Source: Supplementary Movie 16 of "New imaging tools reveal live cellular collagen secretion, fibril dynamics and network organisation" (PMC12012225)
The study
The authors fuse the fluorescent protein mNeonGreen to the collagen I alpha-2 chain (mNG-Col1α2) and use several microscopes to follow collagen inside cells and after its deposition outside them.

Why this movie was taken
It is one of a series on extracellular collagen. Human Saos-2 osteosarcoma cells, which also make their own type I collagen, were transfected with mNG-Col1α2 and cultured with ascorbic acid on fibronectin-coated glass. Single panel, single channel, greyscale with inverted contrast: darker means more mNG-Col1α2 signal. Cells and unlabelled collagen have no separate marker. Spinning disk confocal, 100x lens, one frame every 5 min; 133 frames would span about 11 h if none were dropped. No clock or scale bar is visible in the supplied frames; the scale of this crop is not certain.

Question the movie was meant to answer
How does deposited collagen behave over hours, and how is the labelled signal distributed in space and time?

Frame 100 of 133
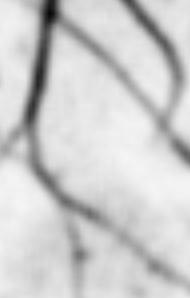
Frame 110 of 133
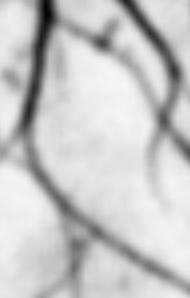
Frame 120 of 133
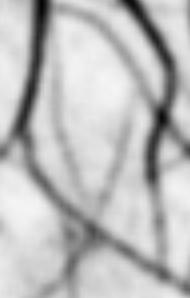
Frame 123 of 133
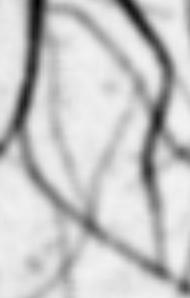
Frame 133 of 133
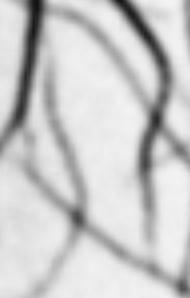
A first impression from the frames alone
Two thin fibrils zipper into one stronger strand after the haze falls and free puncta nearly stop. Seen: the fork sits at the shared base at frame 121, is higher at 123-125, forms a Y with a long stem at 129, and is one continuous darker strand at 133. The spur's contact with the spur branch is lost as its arm joins its neighbour. My earlier measurement put the merged signal near the sum of the two. Inference: fibrils that had grown in opposite directions can bundle laterally, thickening a strand without new collagen and without visible carriers. A climbing fork with a pause suggests adhesion working against tension in the arms. Cell pulling or surface tension at a retracting edge could close the fork as well.

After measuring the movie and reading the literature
Two collagen fibrils zip into one strand
In one event, two thin collagen fibrils zip together from the bottom up and one then lets go at its far end and snaps onto the other, leaving a strand about as bright as the two added together; the paper itself reports and pictures this event.

What drives this event could not be tested: there is no cell or force marker, no z-stack and no second recording. What happens can be seen. Two thin collagen fibrils under bone-tumour cells, grown in opposite directions, share a base on a third strand. From frame 121 the fork between them climbs: row 197, then 182 at frame 124 and 152 at 127, followed by a pause at 150-154 until 130. At 130 the upper end of the right arm dims, at 131 it is a faint stub, and by 133 one stronger strand remains.

The observation is confirmed, in 1 of 1 event. The merged strand carries 1254 units against a mean 1175 for the two arms, and its doubled part ends about where a 76-pixel arm laid along its neighbour would end. This favours side-by-side bundling with little new collagen. The match is only good to 10-20%: the stem at 129 is 14% below the sum, and a box over the whole V gains about 12-24% at 133. The strand is no wider than one arm, so fusion and packing cannot be told apart.

The first reader proposed adhesion against tension, or cell pulling. Other crops lean towards mechanical release. Movie 14 is the same recording (r=0.999). Haze falls in the same frames there and in Movie 21, and a second pair closes in Movie 21. Movie 14 runs on: the network is deformed at 134 and gone at 135; Movie 21 loses its fibrils at about 135-139. Against this, both pairs began to close before or during the haze drop, not after it, and the second pair is slow and noisy. I give release 45%. One fork in Movie 17 stayed unzipped, but its tension is unknown.

The core finding is not new. This file is Supplementary Movie 15, not 16. Its legend says the fibrils grow in opposite directions, zipper from the bottom upwards, and that the right one 'snaps across in just 4 frames'. Fig. 7F prints the same event, and the text mentions zippering. Axon zippering is a close physical parallel, and cells moving collagen fibrils in bone cultures is known.

What remains new is modest: approximate conservation of signal and length, a pause ended by detachment, and loss of the network just after the published crop stops. The last point cautions against reading this one case purely as network building.

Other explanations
DRIVER
1. Adhesion against tension alone, no outside trigger (about 25%). For: orderly climb, pause at 50-53 degrees, as in axon zippering (PMC5478281). Against: the pause ends only when the arm detaches (1 event), and two sites close close together in time.
2. A cell process drags the arm across (about 20%). For: the network is removed soon afterwards. Against: no process or moving punctum seen; an unlabelled one would be invisible.
3. Flow, surface tension or another unseen force (about 10%). Not testable here.
The Movie 17 fork (rows 75-97, drifting the other way over frames 15-48) shows only that one fork can stay unzipped; whether its arms were under tension or anchored was not measured.
NATURE
4. New collagen growing along the fibril (about 10%). For: common in this system (Fig. 7A-C); the V box total rises about 12-24% at 133. Against: the right arm disappears as the shaft doubles, and puncta are few at 124-132.
5. Overlap at different heights (about 7%). For: no z data, merged width unresolved, stem signal 14% below the sum. Against: the stem moves as one line for about 10 frames.
6. Drift, focus or display artefact (about 3%). For: box signal is about 10% low at 131-132. Against: small shifts, neighbours in focus, no saturation; a moving or defocused arm explains the dip.
Fusion and side-by-side packing cannot be told apart.

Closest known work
Nearest: PMC12012225 (source; passages, legends and Figs 7-9 opened). Same event and same pixels, described as zippering, bundling and snapping. Left as new: measurements only (approximate conservation of signal and length, pause ended by detachment, network loss after the crop ends).
PMC5478281 (passages opened): axon shafts zipper into fascicles, vertex motion explained by tension against adhesion. Same geometry; living axons, not collagen.
PMC6759523 (passages opened): GFP-collagen in bone cell cultures shows local fibril motions from cell-generated forces. No climbing fork in the passages read.
PMC12595305 (passages opened): live Dendra2-collagen fibrils at the cell surface; no zippering in the passages read.
PMC5668372 (abstract opening only): platelets pull fibrin fibres; cell-driven analogue in another polymer.
PMC6080847 (abstract opening only): live collagen-GFP deposition in zebrafish.

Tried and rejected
The first fork tracker was contaminated by the second strand; its fork rows for this movie, Movie 14 and Movie 17 are not used. The follow-down tracker replaced it: it failed at frame 117 and gave no stable result on Movie 14's Y, which is judged only by eye, so it is not counted as a control. Gaussian fits at 121-122 are swamped by haze and puncta, so the sum test starts at 124. Puncta counts are noisy and include fibril displacement. Template matching found no clear overlap of Movie 21 with this movie (best 0.84); its same-recording status rests on shared haze timing and network loss, with equal length to Movie 14. Movie 14 matched this movie at r=0.999 with equal frame number and constant offset. MOESM22 was opened but not inspected.

